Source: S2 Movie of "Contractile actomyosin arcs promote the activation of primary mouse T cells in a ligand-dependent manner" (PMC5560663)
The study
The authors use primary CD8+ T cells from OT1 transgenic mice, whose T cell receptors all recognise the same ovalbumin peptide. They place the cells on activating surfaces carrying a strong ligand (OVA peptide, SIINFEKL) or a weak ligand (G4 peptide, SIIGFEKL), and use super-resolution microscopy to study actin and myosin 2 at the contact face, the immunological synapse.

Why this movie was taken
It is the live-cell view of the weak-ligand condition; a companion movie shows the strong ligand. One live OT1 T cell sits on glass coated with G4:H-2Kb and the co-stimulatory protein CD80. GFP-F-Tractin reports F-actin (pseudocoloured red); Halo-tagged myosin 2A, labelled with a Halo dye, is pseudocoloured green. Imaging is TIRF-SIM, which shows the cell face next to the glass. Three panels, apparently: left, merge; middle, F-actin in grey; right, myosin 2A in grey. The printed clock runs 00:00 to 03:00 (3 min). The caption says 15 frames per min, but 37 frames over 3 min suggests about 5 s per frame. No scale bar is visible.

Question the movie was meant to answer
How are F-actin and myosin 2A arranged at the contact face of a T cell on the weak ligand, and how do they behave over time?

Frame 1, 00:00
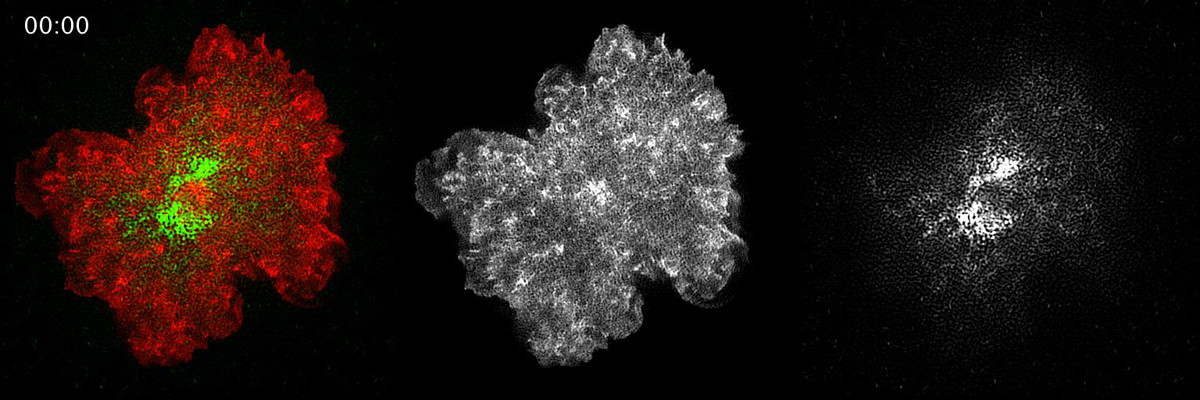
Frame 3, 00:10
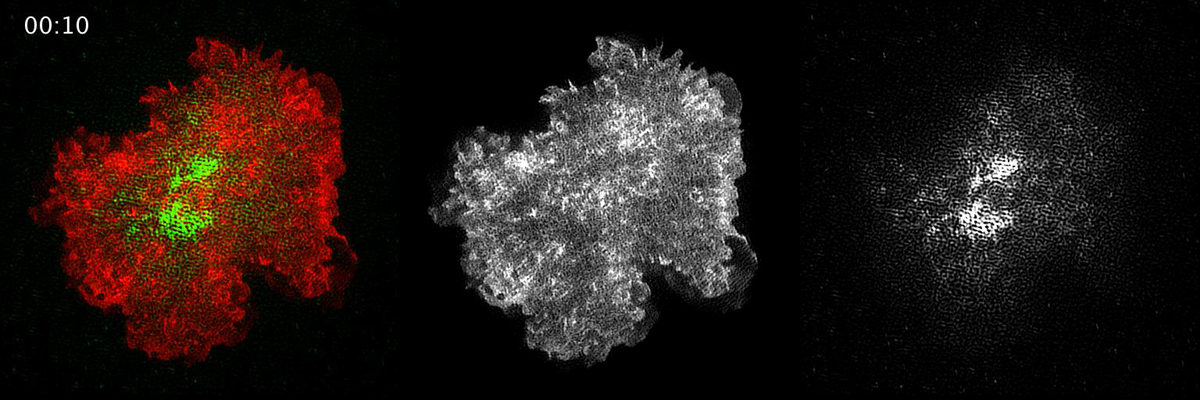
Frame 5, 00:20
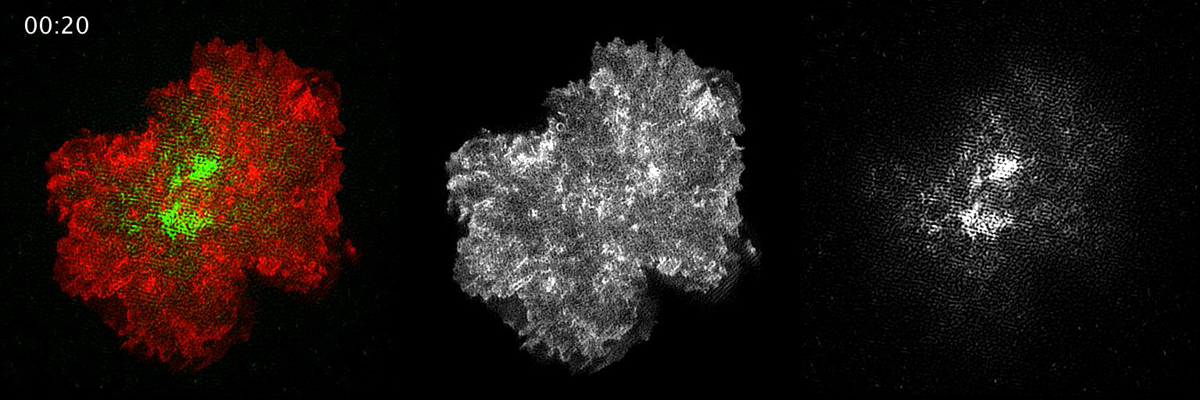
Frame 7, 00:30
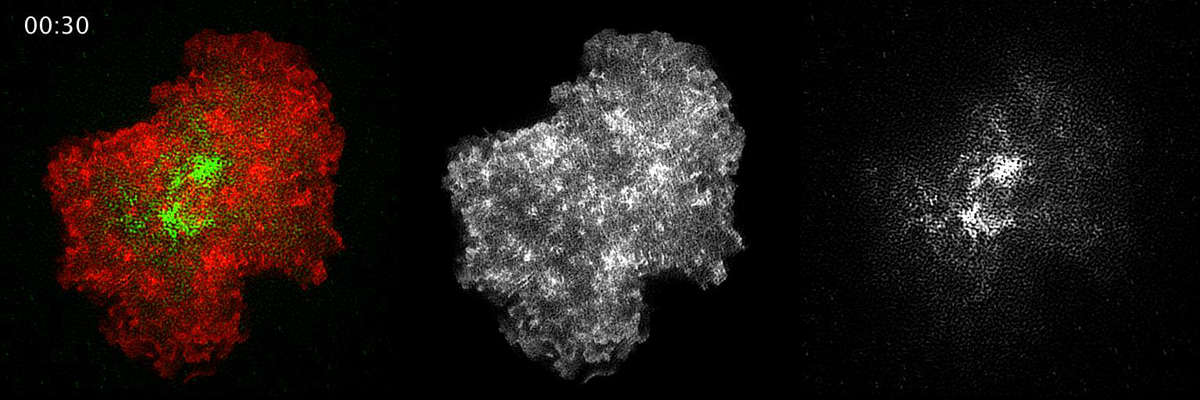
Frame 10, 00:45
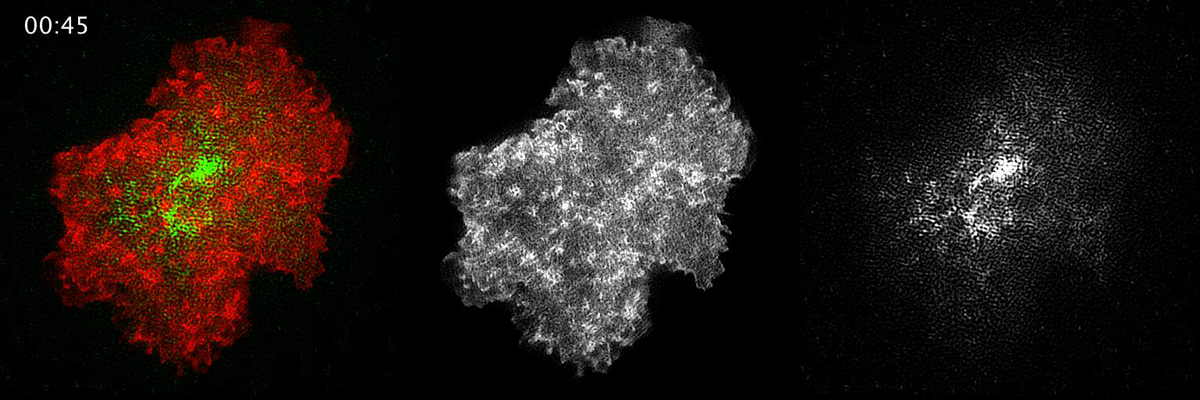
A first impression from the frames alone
A tiny actin ring repeatedly re-forms at one exact spot, even after the cell edge retreats to that spot. Seen: the ring keeps its size and position from 00:00 to about 01:35. It is distorted or lost around 01:40-02:00 and returns as a small round structure at 02:05, when the margin has withdrawn almost onto it. It breaks into short bars at 02:15, is faint at 02:25 and is clear again at 03:00. The nearby meshwork creeps inward without carrying it. Inference: the site outlasts the structure, so the glass or a very stable membrane attachment may template the ring, for example a nanoscale particle or pit that the cell grips or tries to engulf. A self-contained podosome-like ring is less likely to return to the identical place after the edge has reached it.

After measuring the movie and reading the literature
A tiny actin ring pinned to the glass
Under one T cell, a ring of actin about a third of a micrometre wide stays over the same point of the glass for three minutes, loses its round shape once and becomes round again, without actin ever leaving the spot.

The tests that would settle the cause (bare-glass topography, membrane, adhesion or receptor markers) cannot be run on this movie, and the tests that could be run do not favour the first reader's argument for a glass template. What remains is a real, small and unusual structure: one actin ring, in one of one weak-ligand cells and none of one strong-ligand cells.

The ring sits in the notch between the left and upper lobes. In the time average it is a clean circle of radius 3.5 px, probably 0.3-0.4 um across if the SIM pattern period sets the scale (inference). This reconstruction makes many passing ring-like grains, but this site scores as a ring in 25 of 37 frames and no other site exceeds 7. The strong-ligand movie has nothing comparable, although the ring transplanted into it stands out at 12 of 12 positions.

It is attached to the substrate. Its centre moves about 1.6 px while specks on bare glass shift by 0.7 px and the cell's centroid by about 7 px. The first reader's refutation criteria, drifting with the cell or returning more than a diameter away, are not met.

The history was misread. The ring is nearly unbroken to about 01:40, then for about a minute becomes a filled disc, a small ring and short bars, and is round again from 02:45. Throughout, actin at the site stays above the 99th percentile of comparable sites, so one structure changed shape; it did not vanish and return. The edge comes no nearer than 7.6 px from the centre, and ring quality does not significantly follow edge distance (rank correlation 0.19; 0.49 with p 0.056 in the last 16 frames). Inward creep of the neighbouring mesh is visible in kymographs but numerically indecisive.

So 'the site outlasts the structure' is not shown. A collar around a dent made by a speck or pit remains slightly ahead at about 40%, because of the closed shape and a close precedent: neutrophil WASP marks necks of bead-induced dents and forms coverslip-fixed puncta. A glass-bound adhesion or receptor cluster is nearly as likely, 38%: other actin spots in this cell are also stationary, and there is no myosin hole to betray a particle. A self-organised ring is possible, 14%.

The paper does not show or discuss it in the passages read or in any of its figures. It is a new single case of a known kind; sparse beads under T cells would test the cause.

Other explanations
1. Glass-bound adhesion or receptor cluster with an actin collar, no topography (about 0.38). For: ligand is immobile on the glass; actin persists continuously at the site; other stationary non-ring actin spots exist in this cell (y,x = 250,159; 188,158; 202,87); micro adhesion rings last longer with weak ligand. Against: those rings are integrin rings needing LFA-1/ICAM-1, and this glass carries pMHC and CD80 only; only one site is a lasting ring.
2. Self-organised actin vortex or podosome-like unit (about 0.14). For: Arp2/3-dependent 500 nm vortices in HeLa; continuous presence removes the need for an external template. Against: nothing obvious pins it to the glass; a podosome has an actin core, whereas this centre is usually dimmer than the rim (in frames 24-28 it is filled).
3. Endocytic or vesicle collar (about 0.05). For: ring shape. Against: 3 min at one glass position; no membrane marker.
4. Optical or reconstruction artefact (about 0.03). For: honeycomb noise makes transient rings, and a fixed defect would stay still. Against: 25 of 37 frames versus at most 7 elsewhere; shape changes; nothing similar in S1 with the same pattern period.

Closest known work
Nearest: PMC8719638 (passages opened). Neutrophil WASP puncta stay at one coverslip position on the minute scale; WASP marks necks of bead-induced dents and helps recruit Arp2/3. Same: glass-fixed, minute-scale persistence, neck geometry. Differs: HL-60 neutrophils, deliberate beads, WASP/Arp2/3. Left as new: a lasting, glass-fixed F-actin ring seen in one CD8 T cell on weak ligand, cause untested.
PMC8185649 (passages opened): 230 nm WAVE rings at invagination necks, TIRF-SIM; lack F-actin, seen after actin depletion.
PMC4923147 (review, passages opened): micro adhesion rings around TCR clusters, longer-lived with weak stimulation; integrin rings, need ICAM-1.
PMC5316839 (passages opened): 500 nm actin vortices in HeLa; self-organised.
PMC4355629 (passages opened): WASP-dependent actin foci in primary T cells; spots.
PMC6599028 (passages opened): protrusive actin patches in B cells.
PMC9329332, PMC5708734, PMC7140849: abstract openings only.

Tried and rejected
Fixed camera pattern: rejected by shape changes and by S1. Chance honeycomb ring: rejected by the persistence null. Repeated loss and re-formation: not supported, actin stays enriched throughout. Edge proximity as the driver of distortion: not established. Myosin hole as a sign of a particle: not significant. A population of lasting rings: other persistent sites are spots or irregular. Inward flow past the ring: indecisive. S1 candidate at (150,188): fibre junction. Shear fit on the strip through the ring gave NaN and was not used.

